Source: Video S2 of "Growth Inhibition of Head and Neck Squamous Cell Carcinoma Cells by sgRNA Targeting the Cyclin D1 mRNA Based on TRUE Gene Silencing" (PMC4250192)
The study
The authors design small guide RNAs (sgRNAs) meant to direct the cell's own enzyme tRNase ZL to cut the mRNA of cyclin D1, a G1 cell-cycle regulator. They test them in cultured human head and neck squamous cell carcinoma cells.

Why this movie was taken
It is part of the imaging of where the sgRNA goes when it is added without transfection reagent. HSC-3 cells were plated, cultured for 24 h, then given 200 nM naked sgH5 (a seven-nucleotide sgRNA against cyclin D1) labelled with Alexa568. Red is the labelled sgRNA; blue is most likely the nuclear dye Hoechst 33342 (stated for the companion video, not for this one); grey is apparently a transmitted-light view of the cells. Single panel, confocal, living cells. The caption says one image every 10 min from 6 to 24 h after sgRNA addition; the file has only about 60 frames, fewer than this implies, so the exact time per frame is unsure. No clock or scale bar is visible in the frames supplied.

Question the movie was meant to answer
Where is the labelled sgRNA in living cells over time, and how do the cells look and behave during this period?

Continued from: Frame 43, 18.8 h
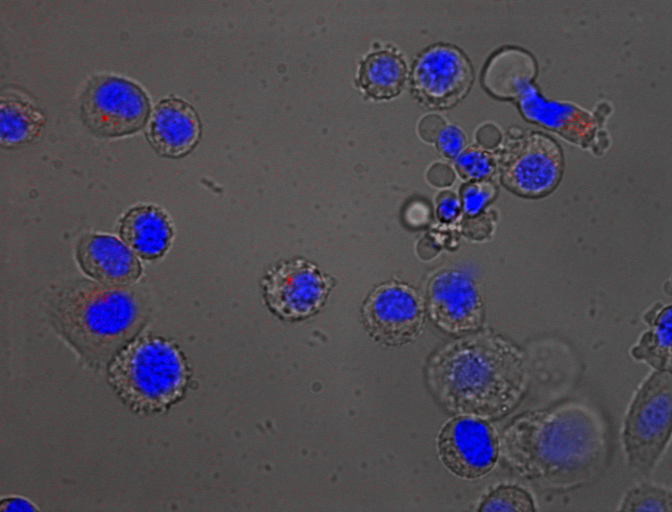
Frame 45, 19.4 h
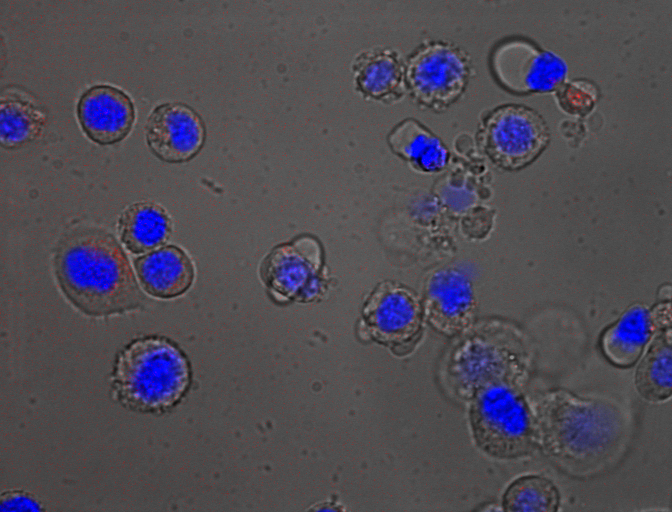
Contraction now sorts organelles within single cells. In the ballooned cell at the chain's far end, the nucleus squeezes through the neck while the sgH5-bearing cytoplasm stretches out by 19.1 h; by 19.4 h compact DNA sits in the balloon and the puncta in a small, nearly separate sphere. A cell at the right edge likewise pushes its nucleus into a balloon. Apoptotic partitioning is likely in the first, though neither shows fragmented DNA.

The lobed-nucleus cell draws its two DNA masses back into one compact, intense body by 19.1 h, capped by a clear balloon. Its nucleus had been pinched rather than fragmented, although such compaction still fits dying.

The isolated cell, after fine blebbing, throws out wide balloons and a DNA-containing lobe by 19.4 h, so its death is now more plausible. Its bright sgH5 spot is gone or reduced to faint specks, as is the upper-left cell's after breaking into several puncta at 19.1 h. Vesicle dispersal, focus shift or release could explain both. The first dying cell's remains blur and dim, perhaps lysing or drifting out of focus.

Healthy behaviour persists: the flat lower-left cell crawls past its neighbours with its label still in discrete specks beside the nucleus, favouring scattered vesicles.

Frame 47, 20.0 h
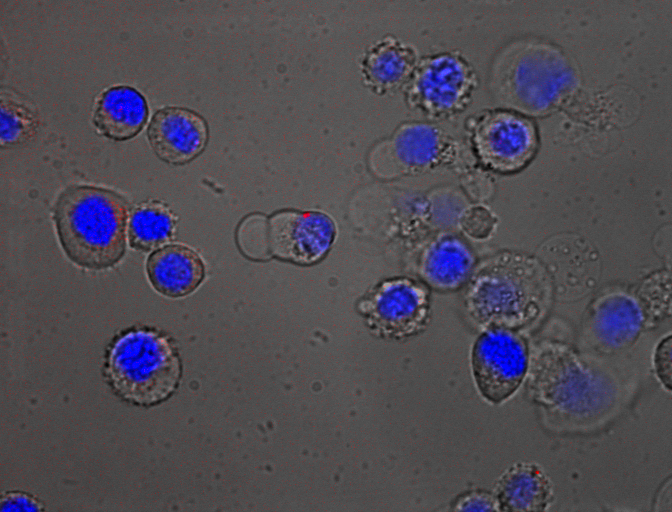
Several contracted, ballooned cells now appear to lyse, as when apoptosis passes into secondary necrosis. The cell at the chain's far end loses its sharp balloon outline by 19.7 h, and by 20.0 h its compact DNA has become broad and pale. The right-edge ballooned cell changes similarly, and the former lobed-nucleus cell in the chain, with its DNA drawn into one compact mass, follows by 20.0 h. A ruptured membrane would let cytoplasm leak out, lowering optical contrast, while chromatin swells. Drifting out of focus could contribute, though nearby cells stay sharp.

In the far-end cell, the sgH5 puncta vanish from their small sphere as outlines fade, fitting loss of label through lysis, or defocus.

The isolated cell stays distinct: several blebs give way to one clear balloon beside an undivided nucleus. Its bright sgH5 spot reappears at 19.7 h, so its apparent loss at 19.4 h was probably movement out of focus, not release.

The flat lower-left cell draws in its spread margin while keeping perinuclear specks on the side facing its neighbours, so it still looks viable.

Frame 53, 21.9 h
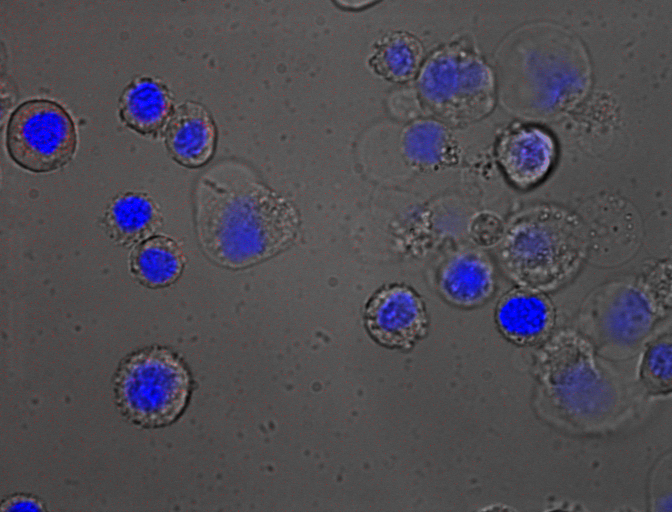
The isolated blebbing cell now dies, most likely by membrane rupture after its long blebbing, so apoptosis passing into secondary necrosis or direct lysis would both fit. At 20.3 h one wide balloon has replaced its two lobes and the sgH5 spot persists. By 20.6 h the cell is swollen and faint, its nucleus then broadens and pales, and the spot has fallen to background, where it stays through 21.9 h. Unlike its brief loss at 19.4 h, this one coincides with lysis, so escape of label from broken vesicles is likely, though defocus remains possible.

The mottled cell follows more slowly: it blebs until about 20.9 h, then swells around paler, two-lobed DNA without dividing. Nearby cells remain sharp, which favours lysis over focus drift for these pale cells.

The flat lower-left cell instead pulls free of its neighbours by 20.9 h and moves away as a smooth, round cell. Its sgH5 forms fine specks across the cytoplasm beside an indented nucleus, consistent with scattered vesicles. The pointed spindle cell also rounds up, its DNA still intense and undivided.

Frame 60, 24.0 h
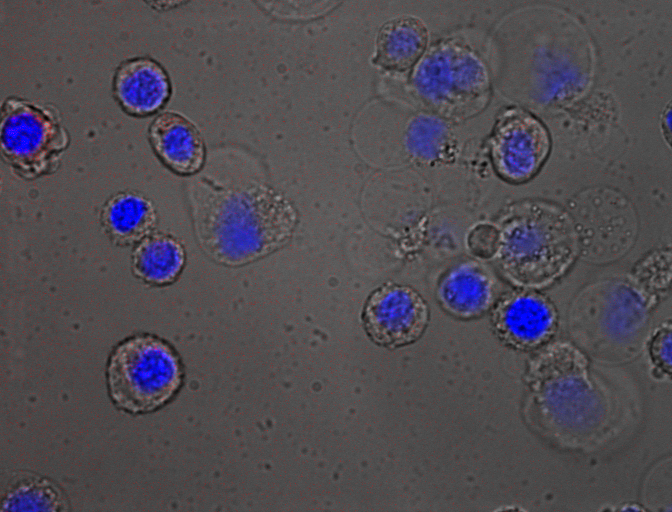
The population ends the movie mostly rounded or dead, with contraction now reaching the smooth, round cell at the left edge, probably the formerly flat, sgH5-carrying one. It drifts partly out of view at 22.5 h, returns and stays round to 23.4 h, then is covered in clear blebs by 23.7 h and ragged by 24.0 h. Abrupt cortical contraction probably drives this. Its DNA is still one mass, and earlier blebbing often reversed, so early apoptosis is possible but unproven. Its label, finely scattered before, gathers beside the nucleus while the blebs look nearly empty, as expected if vesicles are held in the cell body.

The swollen, pale cells barely change over two hours, supporting irreversible lysis. Other rounded cells keep sharp outlines and intact nuclei: the refractile one at right broadens into an oval, and the intensely stained one briefly looks two-lobed without dividing. No clear nuclear pool of sgH5 appears. Without untreated or unilluminated controls, neither rounding nor death can be attributed to cyclin D1 loss.

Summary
Labelled sgH5 enters HSC-3 cells without a transfection reagent. It is designed to pair with cyclin D1 mRNA so that tRNase ZL cuts it, a step this movie cannot show. At 6.0 h most cells are spread and motile, and some hold sgH5 in puncta beside the nucleus, probably in endosomes or lysosomes. Three cells divide: one is in cytokinesis at 8.1 h, one in anaphase at 8.7 h, and one is in two halves by 9.4 h. No clear division follows.

From about 12 h, cells increasingly retract, round and bleb, probably as actomyosin contraction outpaces adhesion. Many respread or smooth again, so early blebbing does not predict death. By 18.2 h one cell, until then a smooth sphere, has broken into DNA-containing and DNA-free pieces, most likely by apoptosis. A lobed-nucleus neighbour is pinched at 18.8 h, compact at 19.1 h and pale by 20.0 h. From about 19.7 h, ballooned cells turn pale and their DNA broadens, consistent with membrane rupture. At 24.0 h most cells are rounded or swollen and pale. Times are approximate because the frame interval is uncertain.

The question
The movie answers this partly. Visible sgH5 lies mainly in discrete puncta beside the nucleus. About a third of nuclei have two or more such puncta at 6.0 h, roughly half or more between about 10.5 and 18 h, and about a third near the end. No diffuse nuclear pool appears. Some puncta overlie nuclei, and label over the flat lower-left cell's nucleus at 11.8 h later lay along its edge. In the companion 3D view at 24 h, the large labelled bodies lie beside, above or below nuclei, but a few fine specks project onto nuclei, so slight nuclear entry is not excluded. Without an organelle marker the vesicles remain an inference, although in mouse fibroblasts about 95% of a naked Alexa568-labelled 15-nucleotide oligo lay in lysosomes (PMC8610720). A faint cytosolic pool, perhaps the active one, could go undetected, and label need not mean intact RNA.

Behaviour is clearer: spread, motile cells become rounded and blebbing, and some die (13.0 to 24.0 h). Without untreated, control-sgRNA or unilluminated cells, this cannot be attributed to cyclin D1 loss.

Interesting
1. Blebbing often reverses, even when violent: the large lower-right cell balloons at 15.5 h and draws most of its blebs in by 16.1 h. This probably reflects a cortex reassembling under the bleb and contracting, as in other cells (PMC3989058). I am confident of the reversal, less so of the mechanism. Imaging labelled actin and myosin, with a caspase reporter and a ROCK inhibitor, would test it.

2. Division seems to stop after 9.4 h although many cells round up. One large cell, probably round since 6 h, has compact DNA at 10 to 11.5 h, then by 12.4 h a broad, pale nucleus without dividing, as if leaving mitosis undivided. G1 arrest would fit the missing divisions but not a mitotic delay; near-UV light alone delays mitosis and reduces divisions in cultured cells (PMC12738901), and dye damage or chance among few cells is also possible. Confidence is low. A FUCCI cell-cycle reporter, with control sgRNA, no dye and reduced light, would separate these.

3. Puncta stay with the cell body, not in balloons (18.8 h). The isolated blebbing cell's bright spot is visible in nearly every frame from 12.4 to 20.3 h, is almost lost once at 19.4 h, and falls to background for good at its apparent lysis (20.6 h). Intact vesicles trapping sgH5 until rupture would explain this. Confidence is moderate, since defocus could mimic loss. LysoTracker, galectin-3 and a membrane-rupture dye in z-stacks would test it.

4. A nucleus-free fragment of cytoplasm, already separate at 6 h, appears to persist to 24.0 h while whole cells beside it lyse. It still creeps and changes shape, so contraction and membrane integrity there need no nucleus. Confidence is moderate, because neighbours hide it briefly around 13.6 and 17.5 h. A viability dye would test whether it stays sealed.

